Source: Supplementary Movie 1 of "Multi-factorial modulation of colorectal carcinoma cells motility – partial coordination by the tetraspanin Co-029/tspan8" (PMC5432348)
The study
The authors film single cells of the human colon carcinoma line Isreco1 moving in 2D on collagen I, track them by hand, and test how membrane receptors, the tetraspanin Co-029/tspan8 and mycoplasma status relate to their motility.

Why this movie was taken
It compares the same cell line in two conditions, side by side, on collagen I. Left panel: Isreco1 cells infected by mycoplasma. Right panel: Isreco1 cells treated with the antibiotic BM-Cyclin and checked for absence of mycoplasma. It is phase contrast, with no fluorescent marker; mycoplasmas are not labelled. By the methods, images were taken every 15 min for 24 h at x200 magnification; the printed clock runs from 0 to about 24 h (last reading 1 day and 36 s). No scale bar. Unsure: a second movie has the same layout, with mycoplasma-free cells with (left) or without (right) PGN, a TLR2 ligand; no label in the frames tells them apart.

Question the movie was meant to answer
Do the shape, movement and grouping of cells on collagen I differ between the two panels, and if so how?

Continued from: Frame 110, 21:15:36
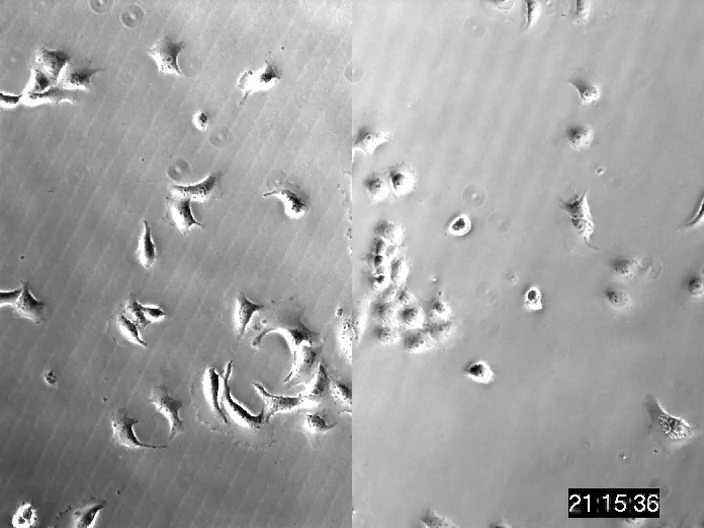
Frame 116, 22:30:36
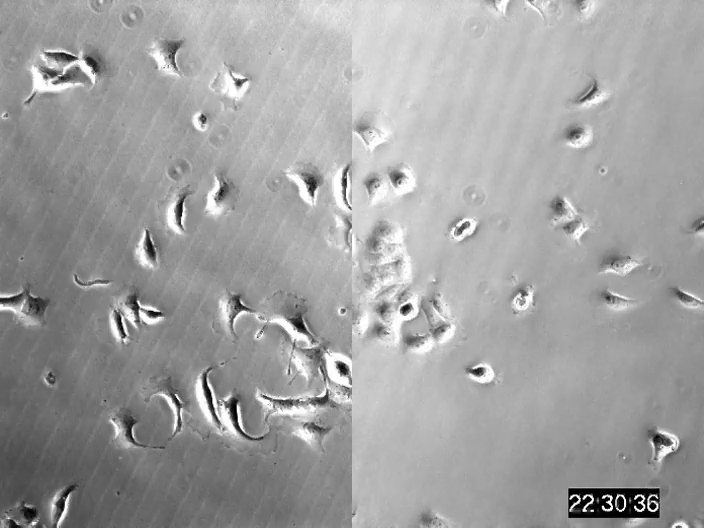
Infected cells are separating again through opposed crawling. The upper pair stays joined until about 22:00, draws out to a last thin bridge by 22:15 and is apart by 22:30, each cell bowed with a thin lamella on its outward side. Probably the actin fronts pull in opposite directions until the residual junction fails. In the crowd, the enclosing crescent spreads a broad, ragged lamella outward while its inner horns thin to beaded fibres still stuck to collagen, and one parallel crescent reels in its upper end. A bright cell arrives from the panel boundary by 22:00 and compacts against them, perhaps entering mitosis. The corner chain gathers into a closed cluster, so infected contacts still form.

In the cured island, the new daughters flatten into a sheet, but one member rounds by 21:45 and stays undivided as a cell-free gap opens beside it, as with earlier rounding. Outside it, the solitary cell that had cycled between sphere and spindle is cut by a clear cleft into two unequal bodies by 21:30. It has probably divided at last, though both bodies still share one outline by 22:30. The lower pair polarises into crescents, and the granular spread cell compacts within 30 minutes. The cell that rounded at 20:30 turns ragged without a clear split: blebbing or attempted respreading are both possible.

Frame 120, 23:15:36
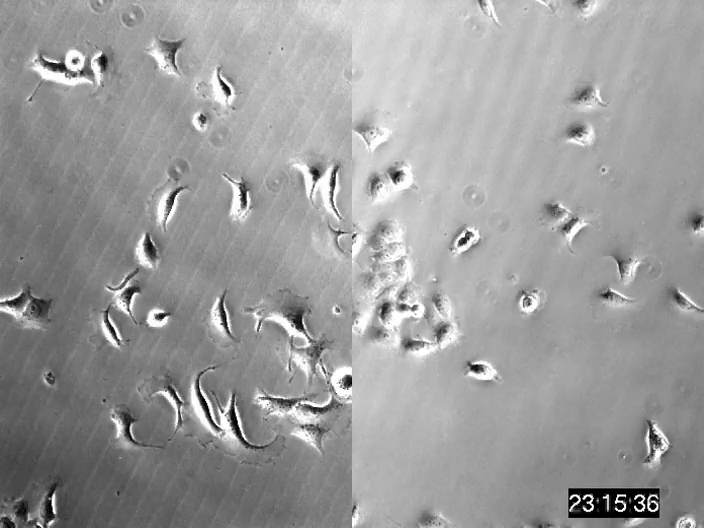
Infected cells finish pulling apart when one last anchor gives way, and some lose their grip to round up. The crowd's crescent stays tied to the fan-bearing cell until about 23:00, then is free by 23:15 with a thin lamella on its convex side, while a frayed stub remains with the fan cell. Probably tension from the advancing front breaks the link abruptly. The three linked bodies, perhaps the multilobed cell's progeny, also come apart in that last step: one rounds, while another touches a thin, curved strand that reached it in under an hour, faster than any cell here crawls, so probably a shed cell fragment or debris. The separated upper pair keeps diverging, one cell trailing a long horn. A corner-cluster member becomes a sphere by 22:45, and the bright boundary cell rounds fully; both are undivided, probably early mitosis.

In the cured island, the rounded member becomes two bodies by 22:45, confirming mitosis, and its daughters stay among their neighbours. The former solitary cell remains two bodies inside one fringed outline, as if its daughters were still pressed together. Nearby, a crescent turns three-pointed and one of a touching pair bows outward. The ragged sphere rounds again, undivided, so attempted respreading remains unproven.

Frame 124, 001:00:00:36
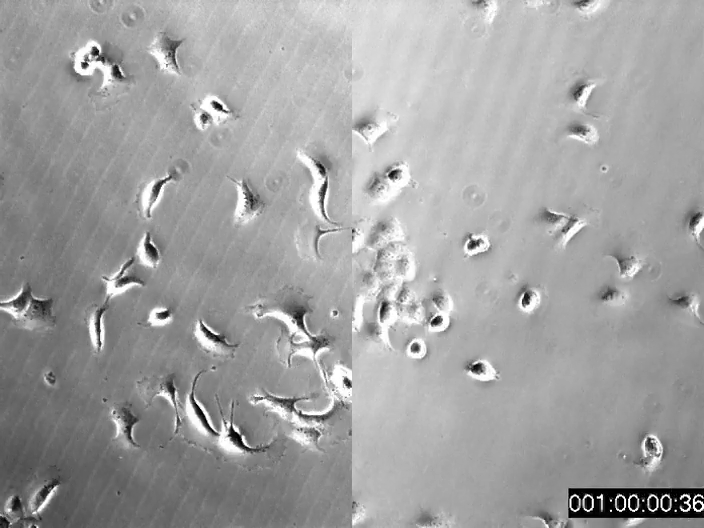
Infected cells end the movie still trading contacts while they crawl. The freed crescent swings and shifts convex side first, probably as its actin front turns faster than its horns release. A lower cell reels in its long tail by 23:30, and two parallel crescents slide into an end-to-end chain. The corner sphere turns two-lobed by 23:30, supporting mitosis, as its neighbour withdraws its tail and compacts. The upper pair keeps moving apart, so that separation lasts, while a different cell above them closes on a small, round, stationary neighbour and compacts against it.

Two cured cells at the island's lower border round, one by 23:45 and one by 24:00, probably entering mitosis and loosening that edge while the packed core holds. The formerly ragged sphere becomes smooth, still undivided; the long-solitary cell keeps its two bodies in one outline.

Over 24 hours, infected cells more often form long-horned crescents and separate after division, whereas more cured daughters stay packed. Crawling, crescents and division occur in both, and unequal starting grouping means these fields cannot prove infection causes the difference.

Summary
Isreco1 cells crawl on collagen I by advancing a broad convex front while their horns and tails release last, probably through actin protrusion, myosin contraction and uneven integrin release. At time zero, infected cells are mostly separate and polarised, whereas the cured field already holds an island of about ten cells. By 08:00, infected cells steer by releasing one anchor at a time, and the cured island is closely packed. Cured cells divide from the first hours. Infected cells divide in a burst at about 09:30–14:00, rounding and then respreading beside their sisters, so both fields hold compact groups at 14:00. From about 14:15, many infected sisters part, often bowing into facing crescents, and the last threads of two followed pairs break by about 18:15–20:00. The cured island loosens from about 15:45 as members round, then regrows, including two divisions side by side at about 20:00–20:45. At 24:00, infected cells form a shifting mesh of crescents and chains; the cured island remains, with rounded cells at its lower edge.

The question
The movie answers in part. Infected cells more often form long-horned crescents, move farther, and make contacts that are more often temporary; more cured cells stay packed. From 03:00 to 05:00, eight infected cells shifted a median of roughly 1.4 rounded-cell diameters, and eight cured cells outside the island about 0.9. From 18:45 to 20:45 it was about 0.5 (14 cells) against 0.2 (12). Ranges overlap, and automatic tracks gave the same direction without firm significance. The frames at 08:00, 20:00 and 24:00 show the shapes best. The difference is one of degree: cured crescents appear at 00:00 and 20:00, cured pairs separate, and infected clusters form at 14:00.

This agrees with the movie's caption, which describes fast arc- or fan-shaped infected cells and nearly static cured cells that stay together on dividing. In the companion movie, where all cells are mycoplasma-free, the cells given PGN are again mostly separate crescents while those without it stay in islands, so a bacterial ligand could be enough. Each condition still has one field, grouping differs at 00:00 in both movies, and panel identity rests on file order, so these frames alone cannot name infection as the cause.

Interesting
First, daughters seem to differ more than dividing cells: infected sisters often part within hours, while many cured sisters stay packed. Infection might weaken new junctions or strengthen outward protrusion; in gastric cancer cells, Mycoplasma hyorhinis raises motility through β-catenin signalling [PMC6718539]. Crowding could also explain it. I am moderately sure of the pattern and unsure of the cause. Track sister pairs at matched density with labelled E-cadherin and actin, then re-infect cured cells.

Second, one infected cell becomes three-lobed by about 18:15 and respreads as apparently three bodies by 21:15. It carried a small round inclusion beforehand, and the smaller lobe appears in its place, so a two-way division plus a living engulfed cell is at least as likely as multipolar mitosis. Confidence is low. Label membranes, chromatin and centrosomes, and count such events in both conditions.

Third, rounding alone did not reveal a cured cell's fate. One solitary cell alternates between sphere and spindle for most of the movie, then shows two bodies by 21:30, probably a late division; a granular cell, round for about 18 hours, then spreads and shifts. Unstable adhesion is my preferred guess for the long rounding. A cell-cycle reporter with labelled paxillin would separate it from mitotic delay, and added neighbours would test whether contact stabilises spreading.

